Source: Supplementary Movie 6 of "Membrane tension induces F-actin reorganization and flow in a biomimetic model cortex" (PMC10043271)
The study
The authors build a minimal, cell-free model of the cell cortex by enclosing purified actin, actin-binding proteins (Arp2/3 complex, its activator VCA, cofilin, gelsolin) and skeletal muscle myosin II inside lipid vesicles (liposomes). The liposomes adhere to a positively charged surface, and the authors ask how mechanical stress in the membrane and in the actin layer affect each other.

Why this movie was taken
It follows one actomyosin liposome on a coverslip coated with 2 mg/ml poly-L-lysine. Four panels show the same field: fluorescent actin (top left, grey), fluorescent myosin (top right, grey), DIC transmitted light (bottom left), and an overlay with actin red and myosin green (bottom right). The myosin inhibitor blebbistatin is included and is deactivated by 488 nm light before imaging. DIC contrast depends on the refractive index difference between inside and outside. The printed clock runs from 0.0 to 6.5 min over 14 frames, about 0.5 min apart. Scale bar 10 µm. The exact focal plane is not stated for this movie.

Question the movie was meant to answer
Do the liposome's appearance in DIC and the distribution of actin and myosin change while it is adhered to the surface, and if so where and when?

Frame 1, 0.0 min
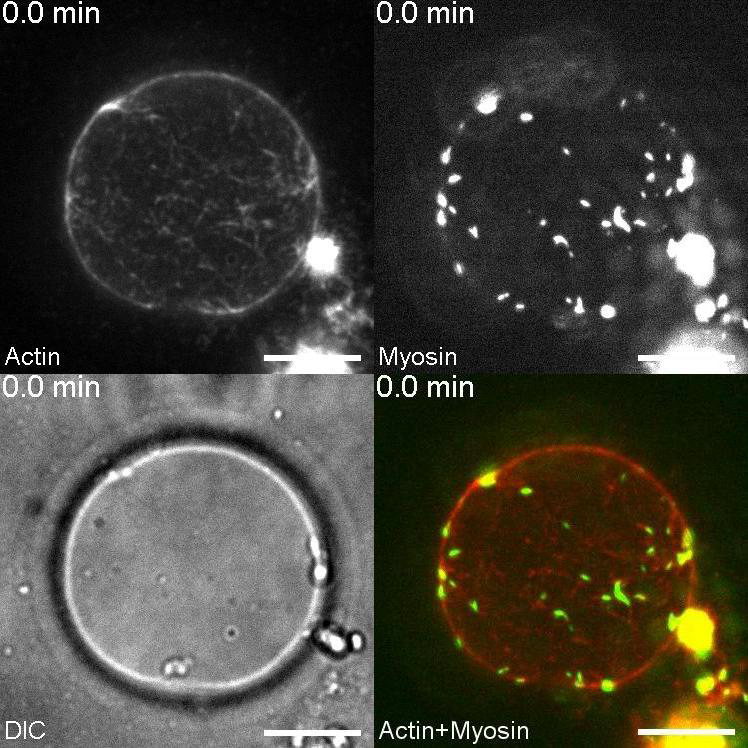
The liposome is a cell-free stand-in for a cell cortex: a lipid membrane enclosing actin, with Arp2/3 activated by VCA to nucleate branched filaments, cofilin and gelsolin to sever them, and myosin II filaments to pull on them. Blebbistatin holds the motors back until 488 nm light inactivates it, so myosin should now be free to contract the network. Meanwhile, the positively charged poly-L-lysine attracts the membrane, and spreading on it should raise membrane tension. The experiment asks how these two stresses, in membrane and actin layer, affect each other.

At the start the liposome, about 26 µm across, is round and apparently sealed. The strong DIC edge, a bright rim inside a dark band, shows that its contents still differ in refractive index from the medium. Actin forms a thin, nearly continuous shell at the membrane, and the short strands across the disc probably belong to the shell near the coverslip. Myosin sits in discrete clusters, many along the rim and others scattered over the disc, some coinciding with brighter actin, as at the upper-left edge. The cortex is thus still spread around the liposome, with no large-scale collapse, although these local foci may reflect early contraction or pre-existing aggregates. The dense actomyosin mass at the lower right appears to lie outside, perhaps debris from another liposome.

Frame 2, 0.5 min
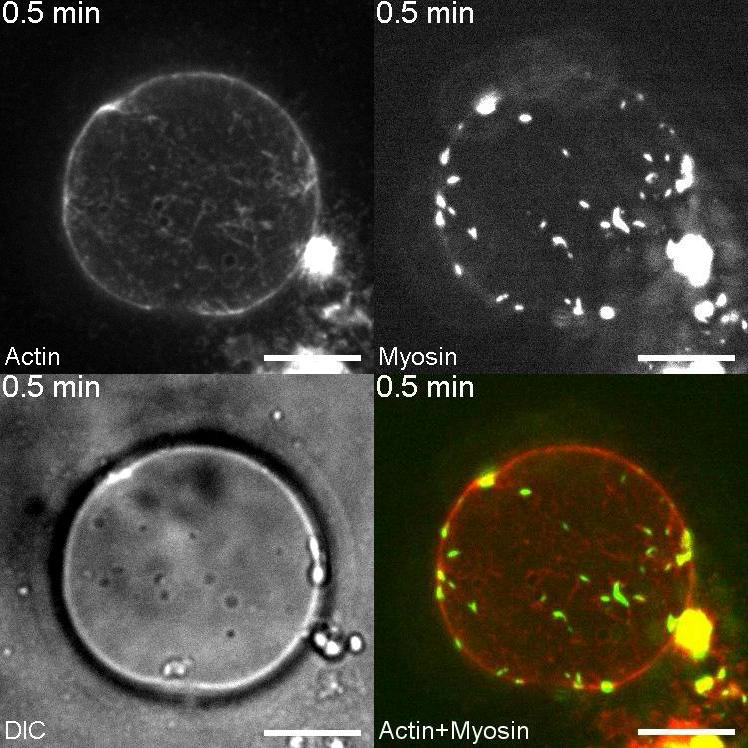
The cortex has not contracted on a large scale over this half minute. Nearly every myosin cluster, at the rim and across the disc, keeps its place, and the actin shell stays continuous with no obvious change in the liposome's diameter. Motors pulling freely on a connected network should gather these clusters together, so the shell is probably resisting them, through its attachment to the membrane or drag near the adhered surface, or the motors are still only weakly active.

The liposome also still seems sealed, because the strong DIC edge shows that its contents have not equalised with the medium.

The fine actin strands across the disc look different, and a few small round gaps edged by actin now show, some lining up with small dark spots in DIC. These could be tiny vesicles or defects in the shell near the coverslip. A slight focus shift could also reveal them, since DIC shading changes outside the liposome too, so I would not yet call this actin remodelling or membrane rupture.

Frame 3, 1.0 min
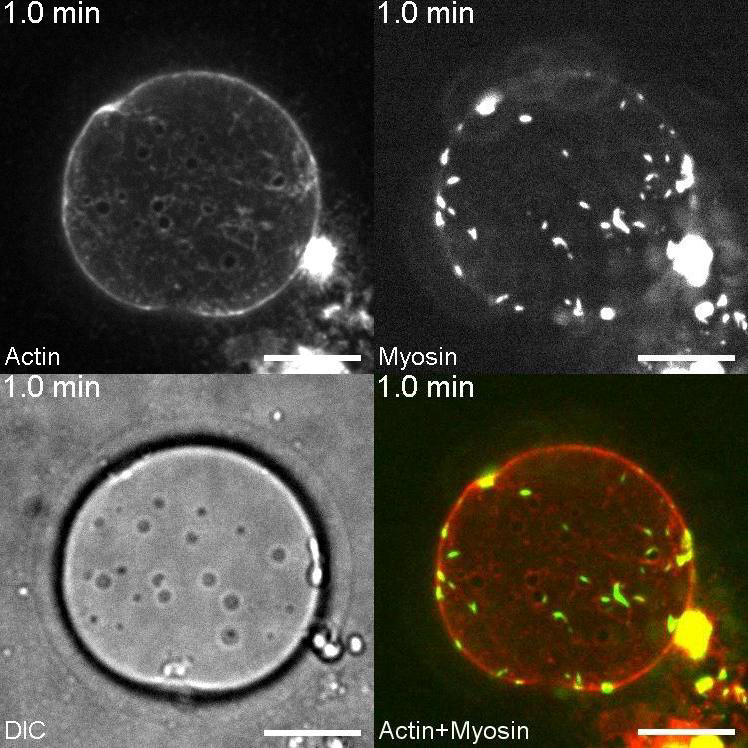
The liposome now seems to be developing round, micrometre-scale pockets across its adhered face. The round gaps that I hesitated to separate from a focus shift now look real: about twice as many DIC spots are visible, several earlier ones have enlarged in place, and many line up with actin-poor discs edged by brighter actin.

Probably, medium trapped as the membrane spreads on poly-L-lysine is collecting into blisters that lift membrane and cortex off the glass. A section near the coverslip would cut each blister as a dark disc with an actin rim. Holes opening in the actin layer, or small vesicles settling there, remain possible.

Myosin probably isn't driving this, since its clusters have barely moved and most spots have none beside them. The contents still differ optically from the medium, so these discs need not be open membrane pores. The dark DIC band has nevertheless drawn in by about 0.7 µm since the start while the actin rim keeps its diameter, so the overhanging dome may be starting to flatten onto a fixed contact.

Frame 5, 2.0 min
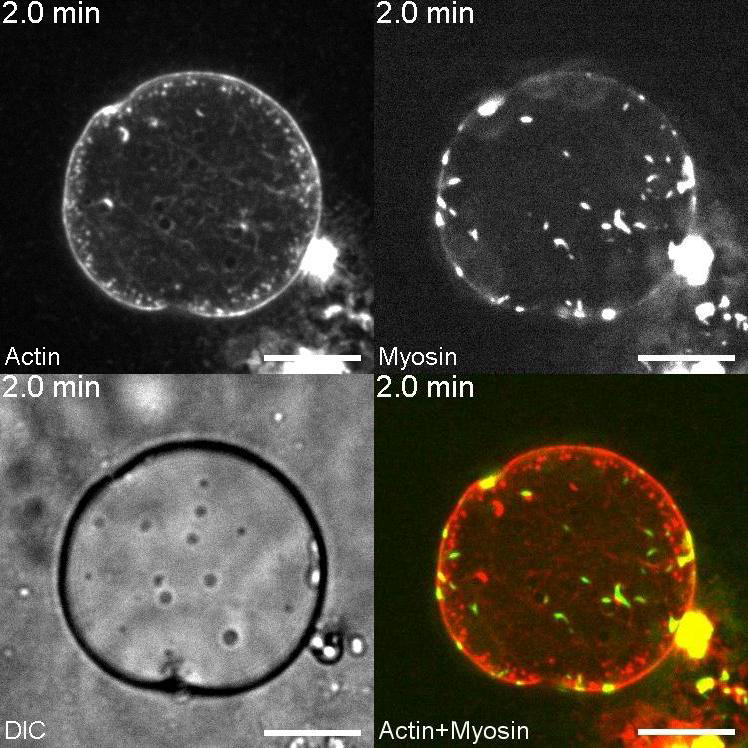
The cortex is reorganising along the liposome's adhered margin. Small actin puncta begin to appear at the lower and right edges by 1.5 min and form a band just inside nearly the whole rim by 2.0 min. Myosin clusters stay put and most puncta contain none, so contraction is an unlikely cause. Probably, adhesion-driven membrane stress at the contact edge promotes local Arp2/3-dependent assembly or clusters existing filaments.

The blisters were short-lived: they multiplied and enlarged until 1.5 min, when nearly thirty were present, and more than half had disappeared by 2.0 min. Two on the left vanish where bright actin crescents now lie, one already brightening at 1.5 min, suggesting that the cortex folds or accumulates actin as they close. This fits draining medium better than stable holes.

The dark DIC band has narrowed and drawn in to just outside the actin rim, which has kept its diameter, and the myosin haze that lay beyond the rim has faded. Particles stuck to the glass stay sharp, so simple defocus is unlikely. The overhanging dome has probably flattened, and on a fixed contact that would mean losing volume, perhaps through transient membrane pores. The contents still differ strongly from the medium, so there is no gross rupture.

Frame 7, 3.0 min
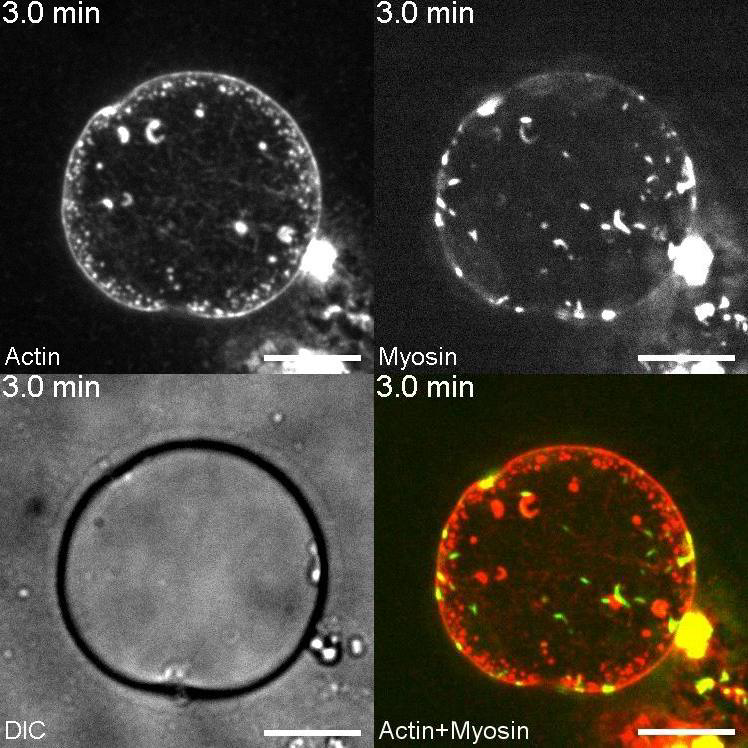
Actin is now gathering into dense patches across the adhered face. Several small foci grow within a minute into spots and crescents 1–2 µm wide, new ones appear, and the puncta just inside the rim become brighter and more numerous. The actin between them fades, so filaments are probably being gathered or rebuilt out of the thin shell, as bleaching alone would not brighten the patches.

Nearly all blisters have vanished by 2.5 min, yet their sites mark where actin collects: 8 of 11 patches lie within 0.75 µm of a former blister, where chance placement would give about one. Blister closure therefore probably seeds most of these patches, perhaps by folding the membrane or leaving loose cortex there. It is not sufficient, because most blisters, including several central ones, closed without leaving a patch.

The established myosin clusters still hardly move, arguing against large-scale contraction. Faint myosin does appear in several actin crescents by 3.0 min, after the actin, suggesting that motors bind patches already formed. Bleed-through is unlikely, since an equally bright crescent at the left has no myosin signal. The strong DIC edge and steady contact diameter show no further sign of leakage.

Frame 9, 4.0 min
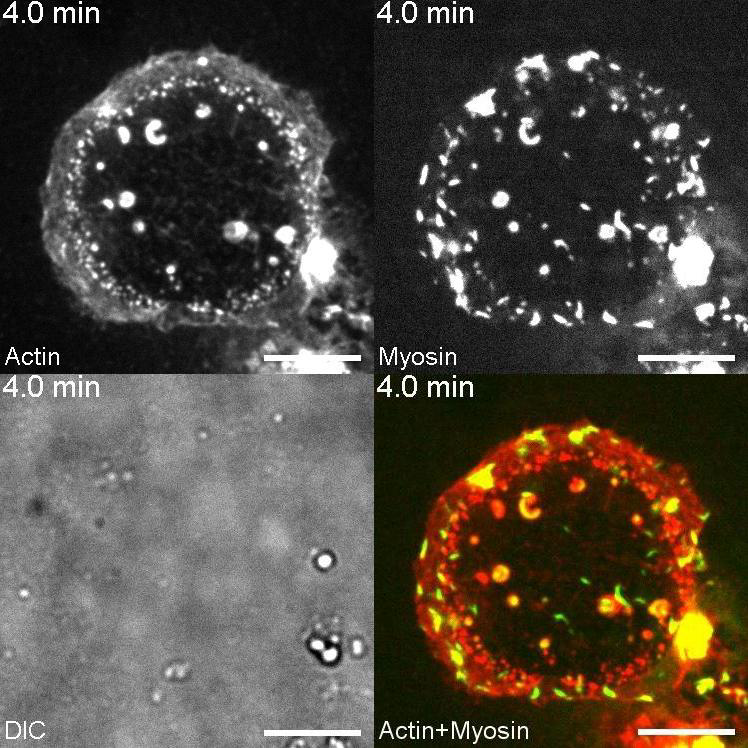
Myosin floods the actin patches, and then the liposome ruptures and collapses onto the glass. By 3.5 min, with the DIC edge still intact, nearly every patch on the adhered face lights up with myosin, several rising from almost nothing to bright within half a minute, and small myosin spots appear among the puncta. One bright actin crescent stays empty, so this is not bleed-through. Motors are newly assembling on or binding to existing actin; the membrane may already be leaking small solutes, as myosin also clusters in another liposome of this study while its DIC edge fades, but I cannot see that here.

The DIC edge is gone at 4.0 min although nearby particles stay sharp, so the contents have equalised with the medium. A ragged skirt of filamentous actin now surrounds the adhered face and reaches about 2 µm past most of the old rim. Many additional myosin clusters lie within it, so it is probably cortex from the upper liposome, brought down to the glass. The centre keeps its strands, clusters and patches in place. A hole probably opened in the dome, letting cortex and membrane retract toward the margin, but the pore itself is not visible.

The established clusters moved little before rupture, so adhesion-driven tension is the likelier trigger, perhaps aided by motor stress.

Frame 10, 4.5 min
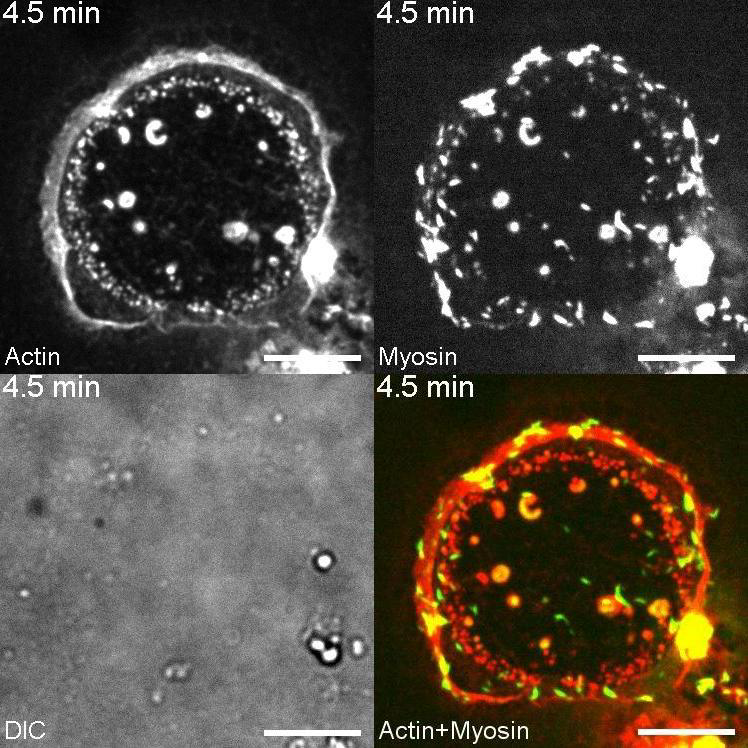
The cortex is now contracting strongly, but only at the margin and only after rupture. The loose actin skirt seen at 4.0 min has condensed into a bright band, broad on the upper left and thin, almost cord-like, on the right and lower left. Actin thins between this band and the puncta, so much of the inner sheet seems to have been drawn outward. A large myosin cluster at the upper right shifts roughly 2 µm outward onto the band, where many others now lie.

This fits a sheet still anchored at its outer edge, which shortens toward that edge once rupture frees its inner side. Myosin probably drives the compaction, although elastic recoil or retracting membrane could contribute.

The puncta, crescents and central myosin clusters hardly move, so the cortex on the glass remains held in place. The DIC edge does not return, so the rupture has not visibly resealed.

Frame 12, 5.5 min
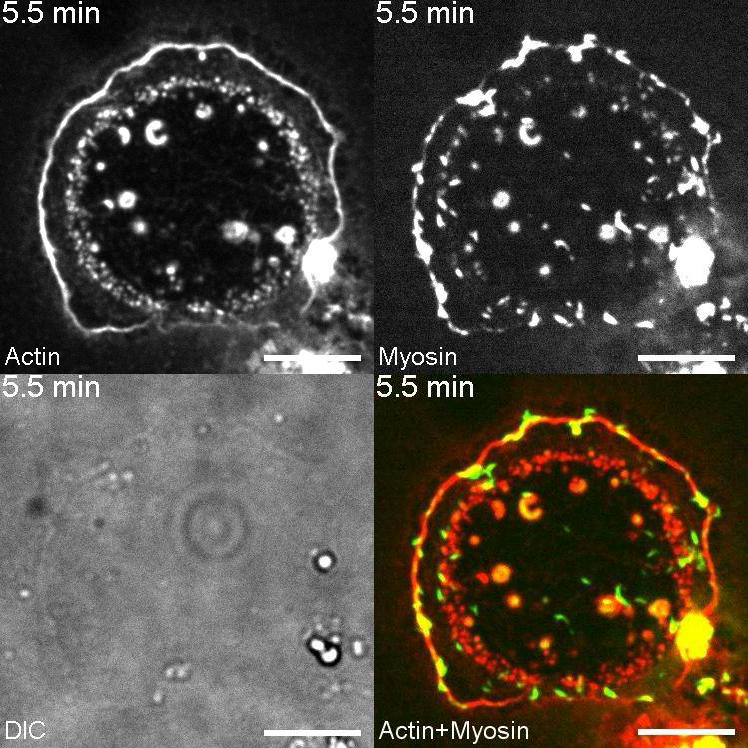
The freed cortex finishes collapsing toward its outer edge. By 5.0 min the broad actin band at the upper left has tightened into a single thin cord, and it changes little afterwards, so compaction is fast and then nearly stalls. Myosin beads the cord and, faintly, lines the stretches between clusters. Corners sit at several large clusters, which may mark anchored points with the cord pulled taut between them.

A contracting purse-string would move inward, but the cord shifts outward by up to about 1 µm at the top, right and lower left. Compaction is therefore mainly across the band, toward the edge. Because that edge moves too, my fixed anchor was too simple: it may be carried by spreading membrane or pulled by actin outside it. Myosin remains the likely motor, but elastic or membrane retraction is not excluded.

The puncta, crescents, central myosin and some clusters beside the puncta stay put, still gripped by the adhered face. The faint DIC rings probably come from a drifting out-of-focus particle, not resealing.

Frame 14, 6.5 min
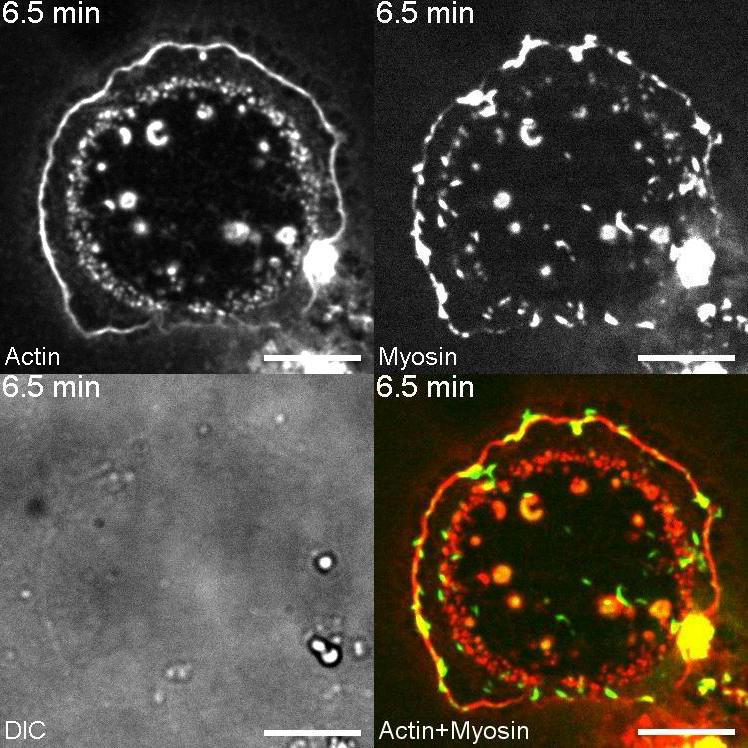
The ruptured cortex has come to mechanical rest. The actin cord and the myosin clusters beading it hold the same outline over this last minute, so both compaction and the slight outward shift have ended. The puncta, crescents and central myosin on the adhered face are just as still.

The cord keeps its small bends and corners rather than straightening or closing inward, so it is probably held to the glass or membrane at many points. Motors may still be pulling against those attachments, or contraction may have run out because the network is fully compacted or ATP is low; a static cord cannot separate these.

The liposome's DIC edge stays absent, so the rupture has not resealed. The DIC rings moved toward the lower right by 6.0 min and were gone by 6.5 min while the cortex stayed put, supporting a drifting particle.

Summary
This cell-free cortex stores stress from two sources: membrane tension from adhesion to poly-L-lysine, and myosin pulling on an actin shell nucleated by Arp2/3 and cut by cofilin and gelsolin. From 0.0 to 1.0 min the shell was thin and nearly continuous, with almost stationary myosin clusters. Round, actin-poor pockets multiplied on the adhered face from 0.5 min, peaked at nearly thirty at 1.5 min and had nearly all vanished by 2.5 min. Over the first 2 min the DIC band drew in around a fixed contact, so the dome probably flattened. From 1.5 min actin built a band of puncta just inside the rim. By 3.0 min it also formed patches and crescents, mostly at former pocket sites; faint myosin joined some, and by 3.5 min nearly all were bright with it.

Between 3.5 and 4.0 min the liposome lost its contents' optical contrast and its upper cortex came down as an actin skirt around the contact. That skirt condensed at 4.5 min and became a thin, myosin-beaded cord by 5.0 min, shifting slightly outward until about 5.5 min. The cortex attached below barely moved. Adhesion-driven tension probably drove the early reorganisation and rupture; myosin probably drove the later compaction.

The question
Yes. The movie answers clearly that DIC, actin and myosin all change, and where and when; it only partly answers why. Actin reorganises first, near the rim from 1.5 min and in patches by 3.0 min, while the DIC edge narrows but persists. Myosin fills the patches next, mainly between 3.0 and 3.5 min. The DIC edge disappears around the whole liposome between 3.5 and 4.0 min and never returns, showing that inside and outside have equalised. Many myosin clusters then join the margin, and actin compacts there from 4.0 to 5.0 min, resting by 6.5 min. The opening pore falls between frames. Without a non-adherent or blebbistatin-active control, one liposome cannot separate adhesion stress from myosin stress.

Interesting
First, the adhered face makes short-lived pockets, and 10 of 13 actin patches at 3.5 min lie within 0.75 µm of a former pocket, against one or two expected by chance, though most pockets leave no patch. They may be trapped medium whose closure sometimes leaves actin-coated folds. I am confident of the match in place, less of the mechanism. Another liposome of this study, with dyed membrane, shows rings of membrane and actin on its adhered face, which favours blisters over holes in actin alone. Interference reflection microscopy with a soluble tracer would test this.

Second, myosin surges into rounded actin patches between 3.0 and 3.5 min, after the actin and before the DIC edge is lost, so rupture did not deliver most of it. One bright patch without myosin argues against bleed-through. Patches may recruit motors, or early leakage may change the buffer and promote myosin assembly. Faster imaging with a small leaking dye would test this.

Third, the freed cortex collapses outward into a cord rather than closing inward, while central structures stay put. This suggests strong attachment below and at the outer edge. In another liposome of this study the freed sheet spread farther and stayed open despite its myosin clusters, so compaction is not inevitable. I am confident of the motion, less of its motor. Keeping blebbistatin active, omitting myosin, or varying poly-L-lysine, with a membrane dye, would separate contraction from elastic or membrane retraction.

